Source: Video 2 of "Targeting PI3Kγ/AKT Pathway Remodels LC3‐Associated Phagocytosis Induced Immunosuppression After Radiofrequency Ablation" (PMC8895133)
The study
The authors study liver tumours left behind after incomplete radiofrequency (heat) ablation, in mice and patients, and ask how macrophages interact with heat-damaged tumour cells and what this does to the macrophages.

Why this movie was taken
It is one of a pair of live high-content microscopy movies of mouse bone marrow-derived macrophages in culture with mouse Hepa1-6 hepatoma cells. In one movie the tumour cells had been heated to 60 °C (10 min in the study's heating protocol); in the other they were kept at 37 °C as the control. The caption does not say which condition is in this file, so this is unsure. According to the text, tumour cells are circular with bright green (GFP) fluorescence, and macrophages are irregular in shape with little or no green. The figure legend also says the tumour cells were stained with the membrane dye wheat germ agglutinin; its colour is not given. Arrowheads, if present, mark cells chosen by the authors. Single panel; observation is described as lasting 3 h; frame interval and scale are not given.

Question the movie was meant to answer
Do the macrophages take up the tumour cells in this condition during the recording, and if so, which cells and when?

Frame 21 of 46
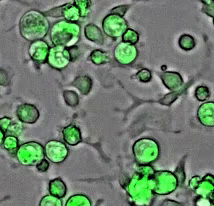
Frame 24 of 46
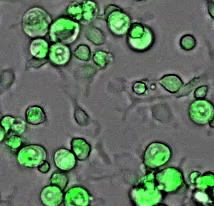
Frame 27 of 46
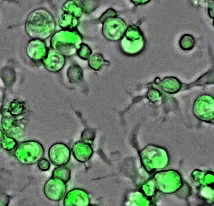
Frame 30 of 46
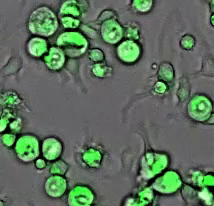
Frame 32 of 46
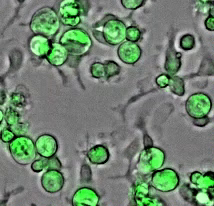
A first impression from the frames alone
A separate group of tumour cells moves as a raft and merges with its neighbours. Seen: the left group is nearly stationary in the early frames. From about frames 19-22 it moves steadily toward the right-hand tumour cells, by roughly two tumour-cell diameters in total, and closes the gap by frames 38-40. The isolated small round cell at upper right hardly moves, so stage drift does not explain this. Macrophages lie beneath, between and at the edges of the group. A spindle-shaped one occupies the gap around frames 29-36, just before it closes. Inference: macrophages may tow or cinch damaged tumour cells into compact islands instead of eating them. That would be herding, and it could alter how residual tumour cells survive. Passive rafting by tumour-tumour adhesion remains possible.

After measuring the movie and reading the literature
Heat-killed tumour cells gather beside macrophages
In one field of heat-killed liver tumour cells mixed with macrophages, ten tracked tumour cells went from six separate groups to two, partly because a small raft of them turned by about 80 degrees and touched its neighbours, but whether the macrophages did the moving is not shown.

The decisive test cannot be run: there is no film of heated tumour cells without macrophages. A contact test inside this movie did not support macrophage transport as a general rule. The cause of the gathering therefore remains open.

The gathering itself is real. The movie shows mouse macrophages among heated liver tumour cells; its condition is identified because the paper's 'dying cells' row in Fig. 3C is a crop of it. At upper left, a group of round tumour cells comes together with a pair on its right while an isolated round cell stays within a pixel. The group rolls more than it travels: four cells turn by about 80 degrees while their centre shifts about 1.3 cell diameters. Motion is not steady. The gap between the leading clump and the right-hand cell stays at 18-23 px in frames 28-35 and closes by frame 37, measured in each frame. The right-hand cell had moved inward earlier.

A second heap forms at lower left, with motion in other directions. Ten selected tumour cells go from six groups to two, not monotonically. Seven of twelve tracked cells move more than one diameter. Diverging simultaneous motions exclude drift and uniform flow, though not local disturbance.

What moves them? One cell of twelve gives a clear case: it travels 36 px with a macrophage attached, reaches a neighbour and is left intact as the macrophage departs. Macrophages also lie under and beside the upper raft. Against this, lasting contact was visible on only three of seven movers and on two or three of five non-movers; the cell with the most constant contact moved least, and the raft's biggest mover showed none. The clearest bridging process withdrew without shortening the gap. Most heated cells carry death stains, but 14% do not. I put macrophage force at about even odds, and purposeful herding far lower.

The control movie shows no merging, but its cells adhere, and six of twelve heated cells moved no further than control cells did.

The paper cites this movie for engulfment, and the passages read do not mention gathering. In its own crop the example cell is intact in the last panel. That concerns this one cell and does not refute the flow-cytometry result. The nearest paper opened reports tethers between leukocytes and transformed cells in zebrafish; what remains new is gathering of dead tumour cells, from one field and two heaps. Effects on residual tumour are untested.

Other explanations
1. Tumour cells stick to each other and shift passively (adhesion, settling, small disturbances). About 25%. For: A-B, A-C and C-D stay within about 8 px throughout, a coherent raft; A moves with no clear macrophage contact; closure at frames 35-37 is abrupt. Against: contact adhesion cannot act across a 20 px gap, nor carry F 36 px.

2. Directed herding or cinching by macrophages (the first reader's idea; part of the 50% above, about 12% by itself). For: F's carriage to H, and macrophages at the gap. Against: bridge withdraws with no shortening; contact does not separate movers from non-movers; B-R2 gap first widens, 34 to 48 px, then narrows to 20; only two heaps in one field.

3. Fluid motion or vibration acting locally. About 20%. For: loose cells; abrupt late step. Against: simultaneous moves in differing directions, and the still isolated cell, though that cell may be stuck down.

4. Surviving tumour cells moving themselves. About 5%. For: 14% of heated cells lack death stains. Against: tracked cells stay round with no spreading.

5. Stage drift, splice or display. Under 3%: fixed cell, no cut in frame differences at 35-38.

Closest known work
Nearest opened: PMC3001901. Zebrafish leukocytes form cytoplasmic tethers with live transformed cells, and a leukocyte is occasionally dragged back by one. Same: mechanical coupling between leukocyte and tumour-like cell. Differs: live cells, the leukocyte is moved, no clusters merge. Left as new: dead mammalian tumour cells rolling and gathering, with one clear carriage (F).

PMC13645013 (opened): macrophage membrane retracts and pulls bacteria off apoptotic-cell clusters. Differs: small particles taken out of a cluster.

PMC6396166 (opened): mouse marrow macrophages engulf heat-killed thymocytes, filmed. Differs: small targets; passages found concern uptake.

PMC10952863 (opened): fly efferocytosis review; passages found concern internalised corpses.

PMC8895133 (source, opened): same movie, engulfment only.

PMC11596049 (abstract only): macrophages engulf bead clusters.

Ten searches found no report of uneaten dead tumour cells being gathered by macrophages; titles and abstracts of open papers only, so weak evidence of absence.

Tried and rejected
Correlation tracking failed on padding. Automatic circle tracking swapped cells. Whole-raft two-diameter translation rejected; a roll fits. Interpolated E-R1 values for frames 36-37 were replaced by a per-frame measurement, which agrees that the closure is abrupt. Towing by the frame 27-30 process not supported. Automatic contact score failed its own negative control and is not used; hand contact scoring did not separate movers from non-movers. Drift and uniform flow rejected. Control movie kept as descriptive only. Heated cells in Fig. S3B unusable as a control.

